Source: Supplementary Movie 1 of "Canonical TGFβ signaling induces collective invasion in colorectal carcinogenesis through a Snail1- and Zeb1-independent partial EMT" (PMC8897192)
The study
The authors grow intestinal organoids from genetically engineered mice, switch on cancer-related mutations in the dish, and test how these mutations and signals from the surroundings affect the organoids' behaviour. "TKA" organoids lack Apc and express oncogenic Kras G12D and dominant-negative p53 R172H.

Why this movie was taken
It compares small intestinal TKA organoids (line 815, from one founder mouse) given solvent or TGFβ1, a signal found in the tumour microenvironment (5 ng/ml in the methods). Organoids were mechanically disrupted and seeded in Matrigel, a gel matrix (probably 3 mg/ml, as in the matching figure), more than a day before treatment. Left panel: solvent control; right panel: TGFβ1. These are greyscale transmitted-light images with no fluorescent marker. Images were taken every 2 h for a planned 72 h; the clock in each panel reads elapsed/total time, and the last usable frame reads 60 h. Each panel has a printed scale bar, apparently 250 µm.

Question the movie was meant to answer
Does TGFβ1 change the shape of the organoids or how they relate to the surrounding matrix, compared with solvent, and if so when and how?

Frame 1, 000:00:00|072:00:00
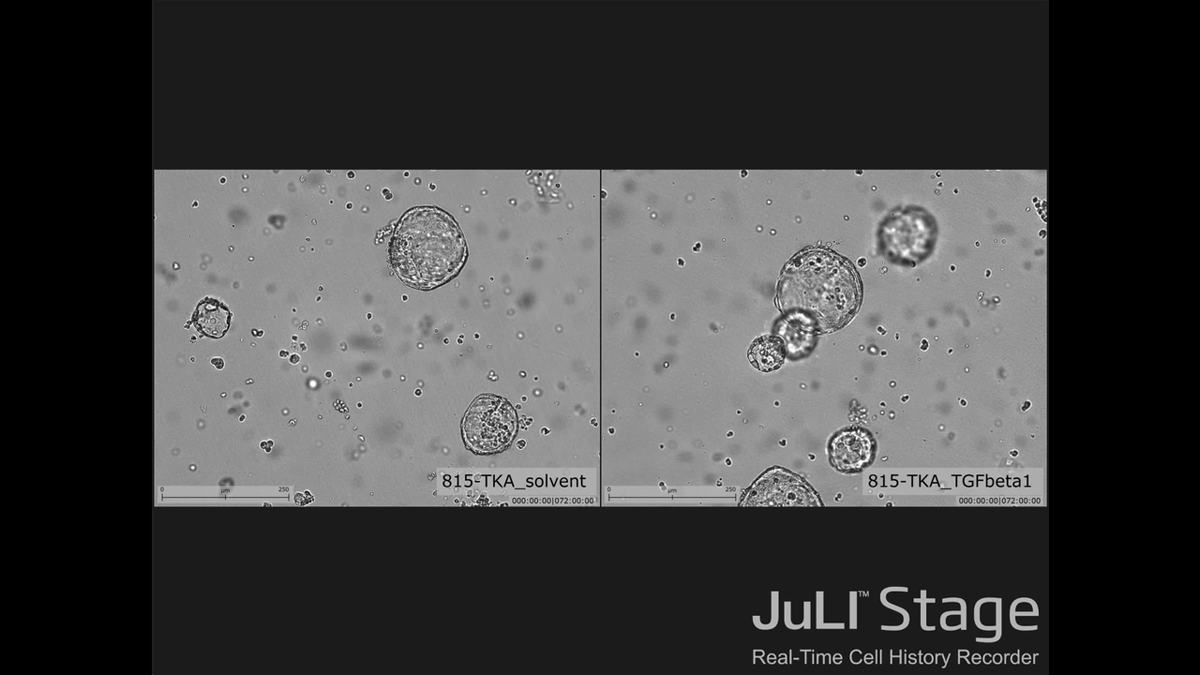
Each organoid is a closed epithelial sac. In organoids of this kind the cells' apical sides usually face a fluid-filled lumen, their basal sides grip the laminin-rich Matrigel, and cell junctions and cortical tension keep the wall sealed and round. Normal small intestinal organoids grow crypt-like buds, but Apc loss keeps Wnt signalling on and typically gives smooth cysts. Kras G12D adds growth and survival signalling, while mutant p53 weakens stress checkpoints. TGFβ1 acts through its receptors and SMADs. In other epithelia it can arrest or kill cells, or, particularly alongside oncogenic Ras, loosen junctions and drive invasion. The experiment asks which response this genotype gives.

At time zero both groups are in the compact, cystic state. Their walls form continuous, smooth outlines around spheres roughly 75 to 165 µm across, with no protrusions or cells streaming into the gel. Dark granules over several organoids are probably shed or dying cells in the lumen. The many small round bodies and clumps between organoids are probably single cells and fragments left by disruption, many likely dead. The TGFβ1 field starts with more organoids, including three that touch or overlap in projection, so each organoid is best compared with its own starting shape.

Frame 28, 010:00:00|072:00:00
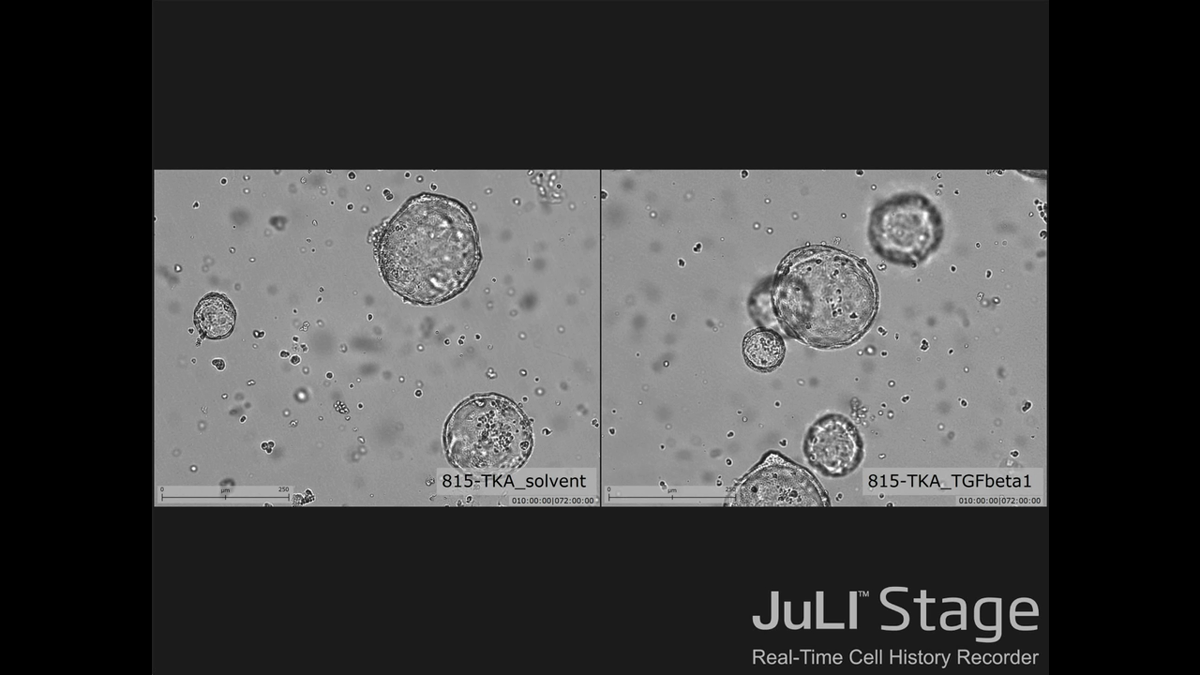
Both groups are mainly inflating, so TGFβ1 has not stopped growth by 10 h. The two larger solvent cysts widen by about 30% and 55%; most TGFβ1-treated cysts widen by about 20 to 25%, and the smallest in each group only by about 10%. A 30% wider sphere holds roughly twice the volume, probably too much for division alone in 10 h, so the epithelium is likely also pumping ions and water into the lumen. The sealed outlines imply that junctions still hold this fluid.

One TGFβ1-treated cyst, cut off by the field edge, forms a blunt peak by 4 h that sharpens by 10 h. This could be early wall remodelling or uneven stretching against the gel. The largest solvent cyst also becomes slightly angular, so I would not yet credit TGFβ1; SMADs act within an hour or so, but epithelial remodelling usually takes longer.

The middle organoid of the TGFβ1 trio shifts alongside and overlaps its large neighbour at another depth, without clear fusion. Displacement by growth or active movement could explain this.

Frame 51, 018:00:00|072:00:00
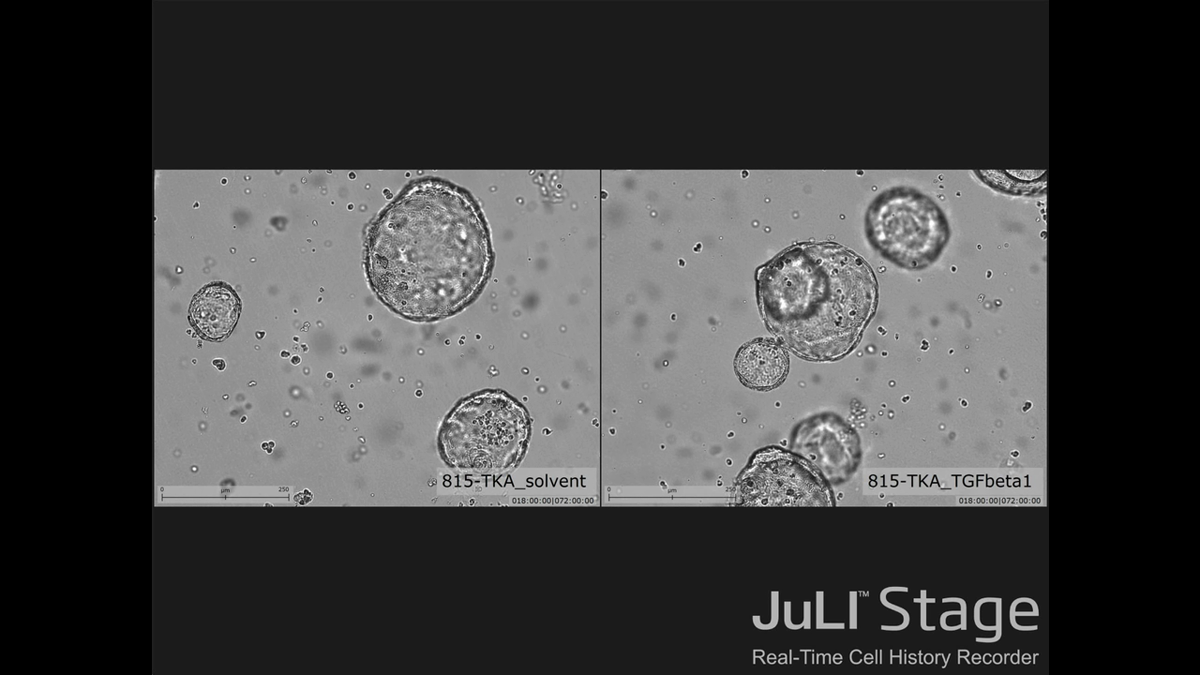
Both groups are still growing as closed cysts, so 18 h of TGFβ1 has neither collapsed them nor made cells stream into the gel. The largest and smallest solvent cysts widen by about 25%, but the lower one barely grows; TGFβ1-treated cysts gain roughly 10 to 30%, the smallest most. These overlapping ranges give no clear growth arrest.

The peak on the edge-cut TGFβ1 cyst blunts into a broad, angular cap, which weakens my suggestion of early remodelling; a growing invasive strand should lengthen. The large treated cyst gains a small corner and a wavier lower wall, but solvent cysts also become angular, perhaps from uneven tension or gel resistance.

The middle organoid of the trio shifts about 50 µm and now lies almost wholly over its large neighbour, while debris stays put, excluding simple stage drift. Cell traction or pushing by expanding neighbours could move it. Its separate outline and different focal depth argue for overlap rather than fusion.

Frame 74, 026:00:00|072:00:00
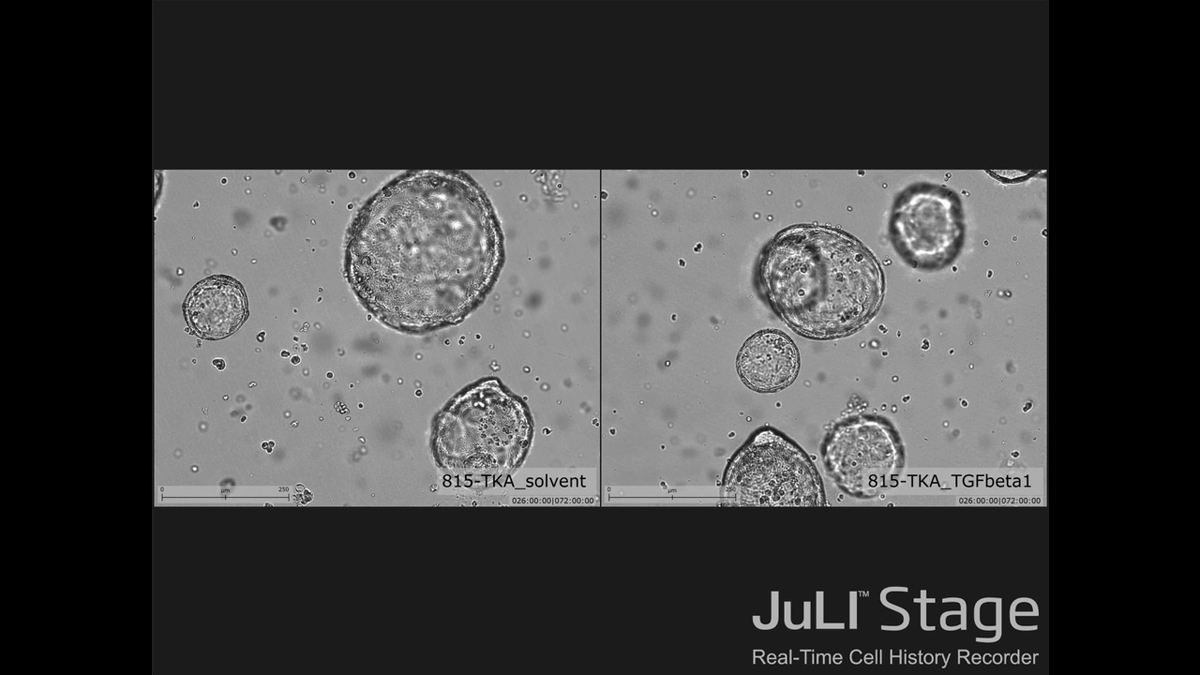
The TGFβ1-treated field is no longer made only of sealed, inflating cysts. A cyst at the field corner, which had swelled into view with a smooth wall, pulls its visible edge back by about 45 µm between 22 and 24 h and still looks slack at 26 h. It has probably leaked lumen fluid, though wall contraction or a shift of the partly hidden cyst is possible. The solvent cysts stay closed.

Treated cysts also move: the lower neighbour slides about 75 µm away from the edge-cut cyst, and the large and upper cysts shift by roughly 40 µm. Many granules in the gel move 10 to 28 µm toward the corner side, as those two cysts do, while other granules, probably at another depth, stay put. The gel is therefore deforming and probably carrying cysts, so their shifts need not be their own crawling. This starts before the corner cyst retracts, and solvent granules barely move.

The largest solvent cyst widens by about 20%, while the large and upper treated cysts become oval with little net growth. The smallest organoid in each group still gains about 15%.

The edge-cut treated cyst regains a sharp peak, but the lower solvent cyst forms one too, so peaks do not yet mark a TGFβ1 response.

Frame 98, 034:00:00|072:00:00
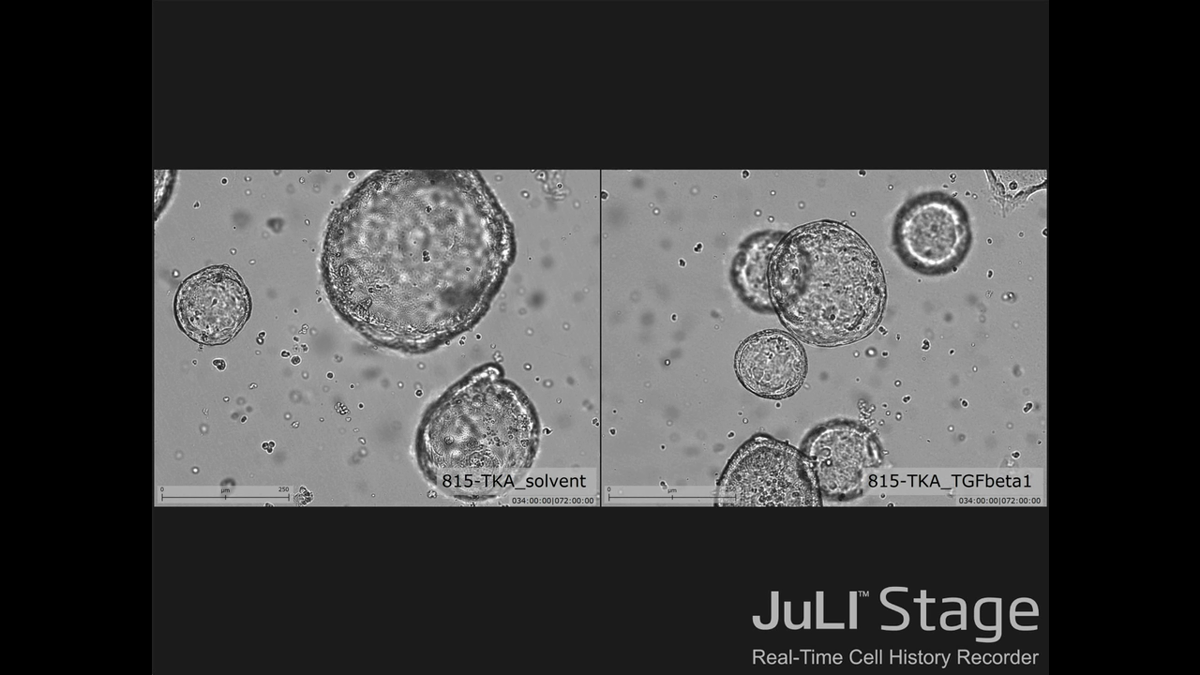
The collapsed TGFβ1-treated corner organoid is now extending protrusions, the first invasive-looking change in the movie. A sparse fringe of fine projections appears outside its edge at 28 h and reaches about 40 µm beyond the tip by 34 h, while the edge becomes pointed, partly concave and advances again by about 30 µm. Its cells are probably gripping and pulling the matrix; wrinkled gel or leaked contents could add to the fringe. Because the wall collapsed several hours before the fringe appeared, loss of lumen pressure may come first. No solvent wall shows a similar fringe.

Growth also diverges. The three main solvent cysts widen by about 19 to 24%, roughly 70 to 90% more volume if spherical. The large and upper treated cysts mainly change shape, although the smallest still widens by about 15%. This favours selective slowing, perhaps through less division or fluid secretion, over general arrest.

The lower treated cyst reverses about 45 µm to overlap the edge-cut cyst, and the overlapping cyst slides partly out from the large one. Reversal makes simple growth pushing less likely; traction or a shifting gel could explain it. The lower solvent cyst's peak becomes a hooked knob, so local folding or budding does not require added TGFβ1.

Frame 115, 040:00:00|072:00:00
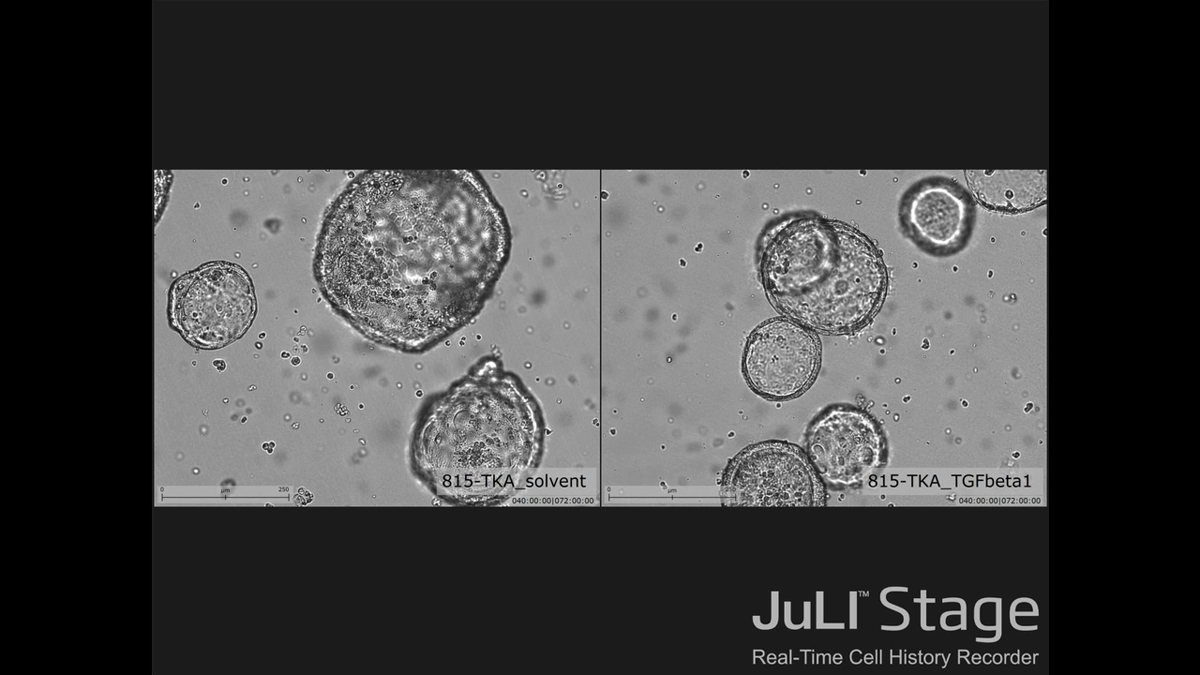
Protrusive edges have now appeared on a second TGFβ1-treated organoid. The large cyst rounds up and gains short bumps and spikes along its outer wall by 40 h, while still inflated. They are probably basal protrusions gripping the gel and would be stronger evidence if they persist.

The corner organoid, already fringed, carries projections about 30 µm long at 36 to 38 h, but by 40 h its wall is a broad, rounded cap with only traces of fringe. The cap suggests that the cyst resealed and refilled with lumen fluid, so a protrusive edge is not yet a permanent loss of cyst form. Refilling alone would not account for the projections seen over the preceding hours, so I would keep both ideas: a leaky lumen and cells reaching into the matrix. The large cyst's overlapping neighbour slides back over it.

The largest solvent cyst swells until 38 h, then narrows by about 6% within 2 h, suggesting a partial fluid leak or wall contraction without spikes. The smallest organoid in each group still widens by about 12%, so the growth gap has not widened consistently. The lower solvent cyst's knob becomes a cluster of rounded lobes, probably local budding or extruding cells, without added TGFβ1.

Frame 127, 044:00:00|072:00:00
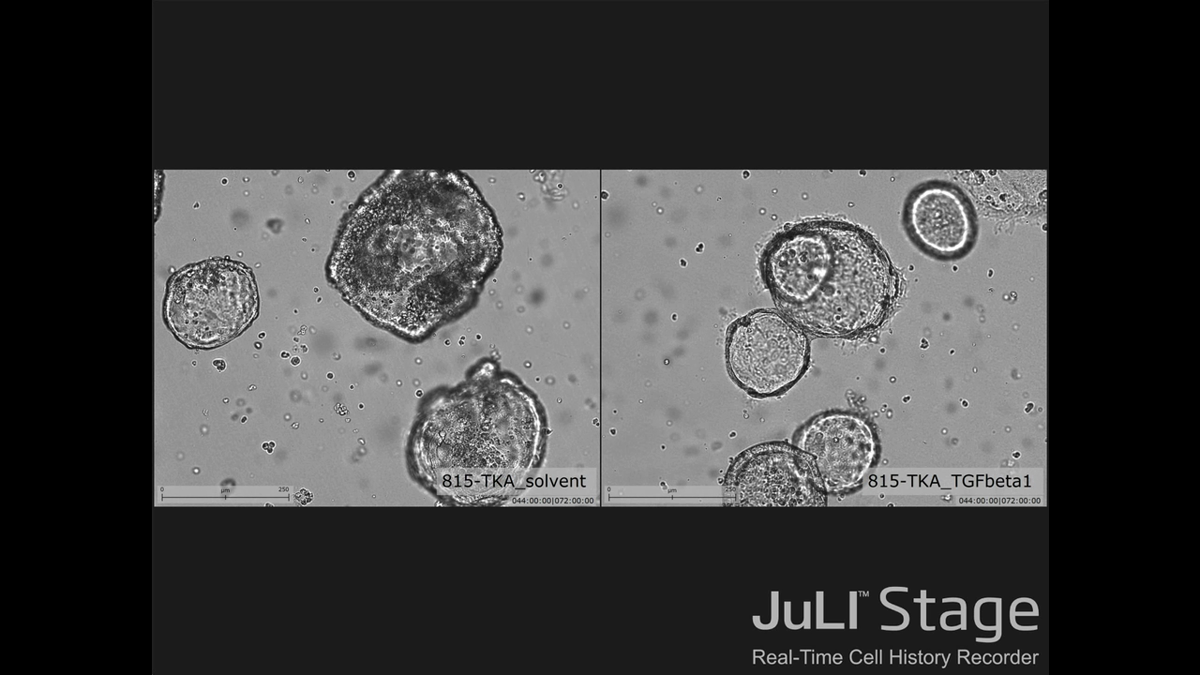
The large TGFβ1-treated cyst is now changing how its basal surface meets the matrix. The short bumps seen at 40 h persist and spread, and by 42 to 44 h form a fringe of fine spikes, roughly 10 to 25 µm long, around much of its exposed wall. Its cells are probably extending actin-rich protrusions that grip Matrigel, an early invasive change, though taut gel fibres could look similar. No cells have visibly left the cyst.

The treated corner organoid loses its smooth wall again by 42 h and stays granular and fringed at 44 h, so its rounded cap was brief. Leaking and resealing may explain its changing wall, but not the fringe, because the large treated cyst is fringed while still inflated. The largest solvent cyst narrows by about 11% between 42 and 44 h, becoming darker and angular without comparable spikes, so shrinkage alone does not produce them.

The other solvent cysts still widen slightly, by about 2 to 6%. The large cyst's lower neighbour moves about 30 µm outward and stays round, but its wall is now uneven with faint tufts in places, while the upper cyst and bottom pair remain smooth. The response is therefore staggered rather than simultaneous.

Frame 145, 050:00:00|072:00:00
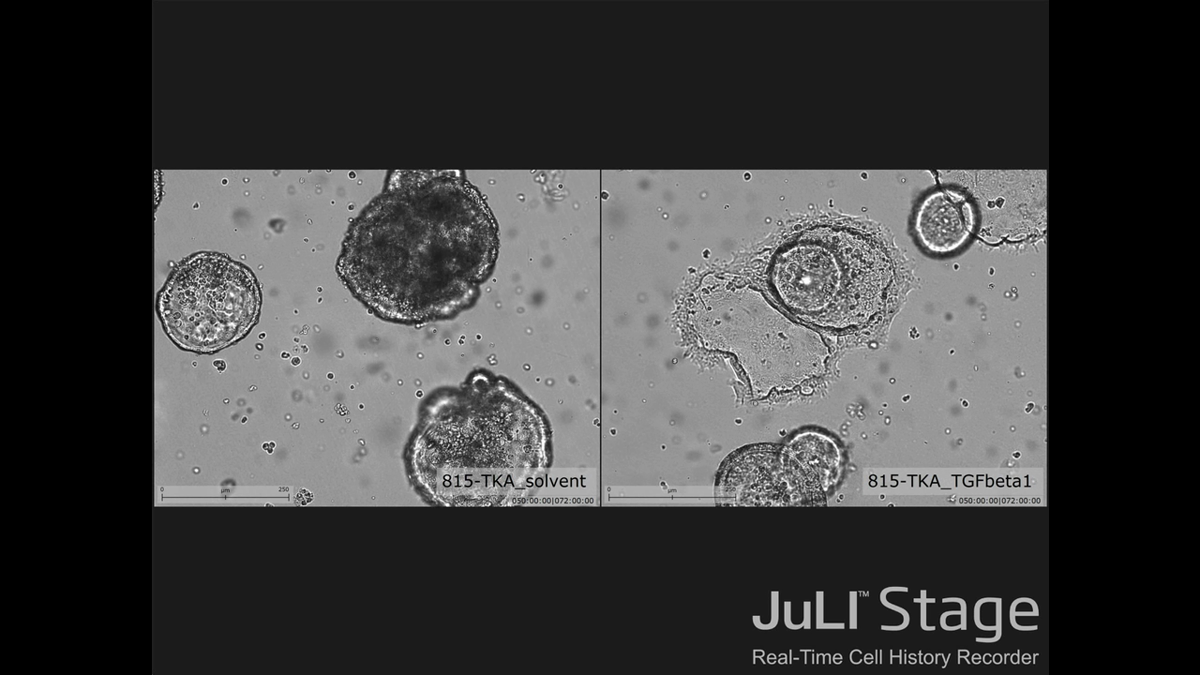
TGFβ1-treated organoids are now changing from inflated cysts into flattened, matrix-engaging sheets. The large cyst's lower neighbour gains a clear fringe on its outer side by 46 h. By 50 h its round wall gives way to a pale, angular sheet about 300 µm across, nearly twice its earlier width. Its cells probably spread as cortical tension and lumen pressure fail.

The matrix itself reports the pull: granules in the gel on several sides of these organoids move roughly 15 to 30 µm toward them, opposite to the advancing edge, while more distant granules and those in the solvent field stay nearly in place. Inward displacement fits cells gripping and drawing in the gel better than a sheet merely pushing outward. How much of the spreading lies within gel and how much along a surface remains unclear.

The large treated cyst keeps its central outline, but its fringe broadens to roughly 50 µm. The corner organoid also spreads, with a dark, uneven edge that suggests partial folding.

The largest solvent cyst narrows by a further 8%, darkens and becomes lobed without spreading, while the other two still inflate. Shrinkage alone therefore does not cause the sheets, strengthening the case for TGFβ1. The upper cyst and bottom pair remain smooth, so timing varies; no single cells clearly detach.

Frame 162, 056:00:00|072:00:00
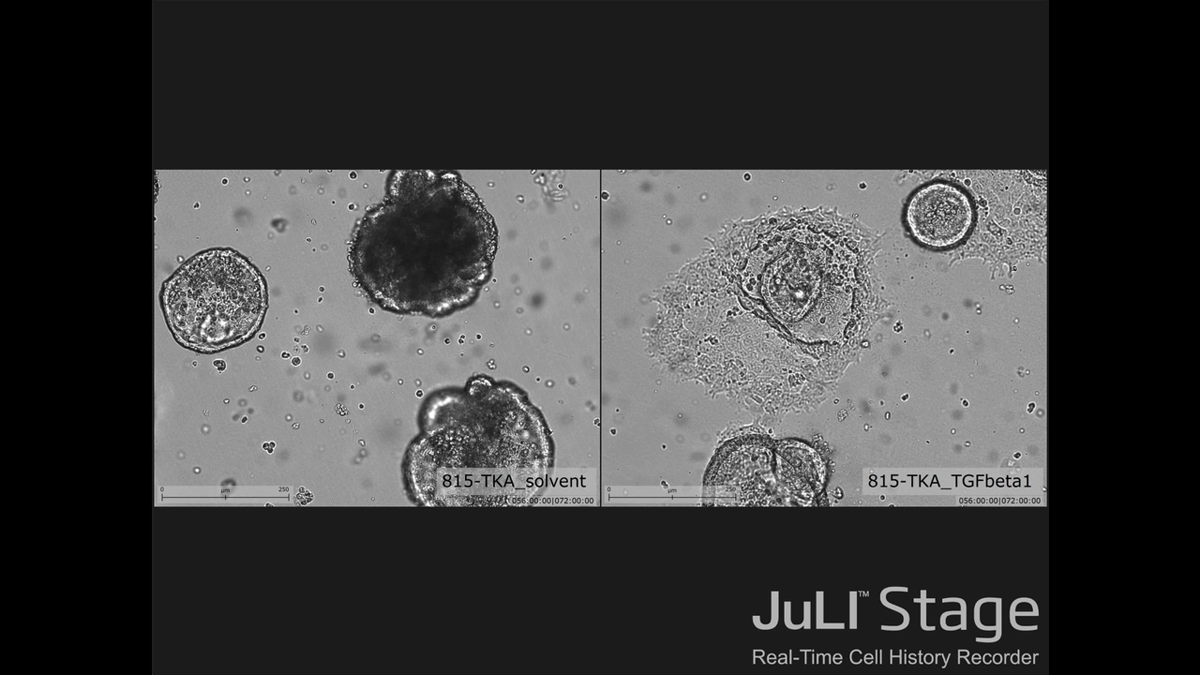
TGFβ1-treated organoids are now losing their cyst architecture one after another. The large cyst's flattened neighbour loses its dark, folded rim by 52 h, and the corner organoid does so by 54 h. Both become pale, granular, spiky-edged sheets, consistent with epithelium flattening as its cells pull on matrix. The large cyst's own wall crumples by 56 h within a broad apron, while the small organoid over it narrows and becomes pointed. The joint sheet advances about 55 µm on one side, even as nearby granules are still drawn toward it. Scattered granules within it could be released lumen debris or dying cells, but an advancing edge argues against disintegration alone.

The edge-cut cyst of the bottom pair shows a first patch of fringe at 54 h, which covers more of its outer wall by 56 h, and the pair flattens where the two cysts touch. The upper cyst stays round without clear growth, so even a near neighbour of a spread sheet can resist.

The largest solvent cyst shrinks another 6% and darkens, with beaded cells or blebs at its surface, but forms no sheet, and the other two remain inflated. The treated cells spread collectively. In a later study of organoids with these mutations, TGFβ1 likewise produced cohesive spreading sheets with partial epithelial–mesenchymal transition [PMC12092639]; here, markers would be needed.

